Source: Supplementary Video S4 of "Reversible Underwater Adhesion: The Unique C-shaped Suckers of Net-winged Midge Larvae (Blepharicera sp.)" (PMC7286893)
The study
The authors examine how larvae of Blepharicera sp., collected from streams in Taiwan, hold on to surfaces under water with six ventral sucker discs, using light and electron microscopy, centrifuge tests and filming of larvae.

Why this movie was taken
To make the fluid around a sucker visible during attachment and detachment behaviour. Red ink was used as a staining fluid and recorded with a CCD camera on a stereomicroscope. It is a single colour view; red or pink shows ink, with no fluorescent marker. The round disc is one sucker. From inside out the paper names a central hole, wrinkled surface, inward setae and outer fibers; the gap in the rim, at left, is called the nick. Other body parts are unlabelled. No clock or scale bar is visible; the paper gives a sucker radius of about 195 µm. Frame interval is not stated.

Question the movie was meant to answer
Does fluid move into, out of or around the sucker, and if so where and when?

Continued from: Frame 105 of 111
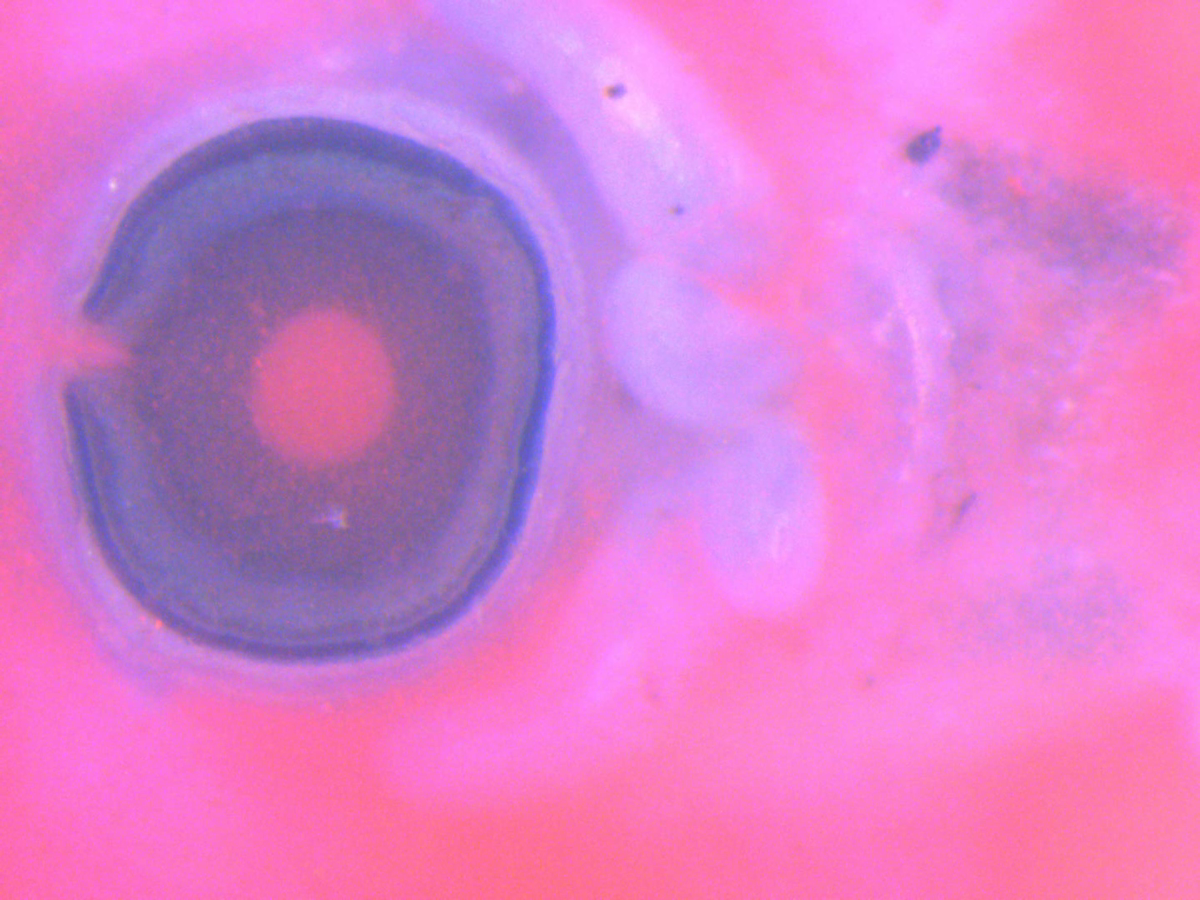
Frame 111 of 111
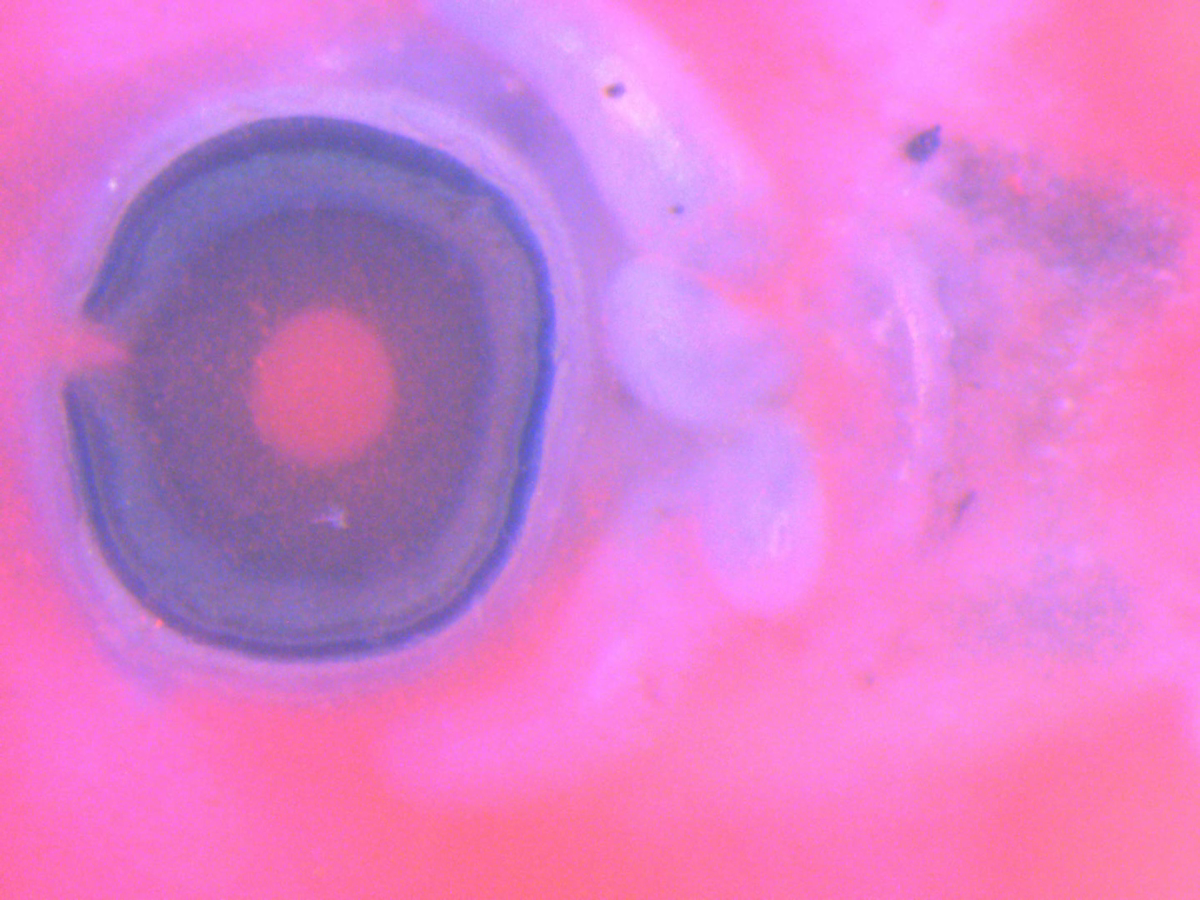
The sucker ends the movie still in its grip posture, with only a micrometre or two of further speck movement at the hole's margin, too little to tell continuing seepage from a stall over this short interval. Entry into the chamber, which I suggested might be starting, is not confirmed.

The ink wedge neither lengthens nor widens, so the larva never visibly opens the nick. Over the whole movie, ink specks leave the nick and fan out slowly beneath the disc, some reaching the hole's edge and fainter ones creeping past beside it, with no outflow or pumping. Lower chamber pressure drawing fluid through a small leak would explain the inflow, and a slow piston rise remains possible. No convergence on the hole is seen, so the chamber as its destination is inferred.

The disc and the body around it have shifted together by about 5 µm since the start, so the larva probably slides very slightly without letting go. Without a detachment, the nick's role in release stays untested here.

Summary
The larva holds on with a flexible cuticular disc. In other blepharicerids, muscles raise a piston to lower the pressure in the chamber above the central hole, and muscles open a notch, probably the nick here, for rapid release (PMC8565926). Through frames 1–111 the sucker keeps its grip posture, with the rim closed except at a nick that never widens. Ink already appears to fill the hole at frame 1.

Ink specks creep beneath the disc from the nick side throughout. One leaves the tip of the ink wedge at the start and moves about 30 µm by frame 16, then 19, 14, 12, 10, 7 and 7 µm in successive intervals, reaching the hole's margin by about frames 90–105. A second pinches off the wedge around frames 52–61 and follows it. The specks fan out from the nick and slow with distance, as fluid from a narrow leak would in a thin film. The leak itself probably weakens by about a fifth in the second half. Lower chamber pressure is the likeliest driver, though a slow piston rise could look the same. Elapsed time is unknown.

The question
The movie answers it partly. Fluid moves inward beneath the attached disc, entering at the nick: two specks are seen to leave the ink wedge there (frames 1–16 and 52–61). It then spreads as a fan toward and beside the hole, with little movement resolved on the far side. No outflow, pumping or stream of ink is visible. Entry into the chamber is unproven, because specks fade against the ink in the hole (frames 105–111) and the flow does not visibly converge there. The movie shows neither attachment nor detachment, so it cannot show how that ink got in or whether opening the nick floods the sucker. Pressure was not measured.

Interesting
1. The sucker seems to tolerate a slow leak, which it may offset by raising the piston. The leak is well supported; compensation is a guess. Pressure recording with side-view imaging of the piston would test it.

2. Specks slow with distance from the nick. From frame 16 to 76 the square of the first speck's distance from the nick grows at a nearly constant rate, and the second speck slows in the same way. Spreading from a point through a film of even depth explains this better than jamming on the wrinkled surface. In Hapalothrix the disc's spines touch glass only by their tips (PMC8565926), so the film here may be the space between such spines. Tracking neutral beads at a known frame rate, with gap thickness measured by interference imaging, would test it.

3. By frame 111 the disc, hole and surrounding body have shifted together by about 5 µm relative to the pale mark, mostly crosswise to the nick–hole line, and the disc seems to have narrowed by just under 1%. The mark is therefore probably not on the disc, perhaps on the substrate, and the larva may creep under load while gripping. Movement of the optics could mimic the shift, and slight tilt the narrowing, so confidence is moderate for the shift and low for the narrowing. Marking disc and substrate and filming under a controlled side pull would test it.

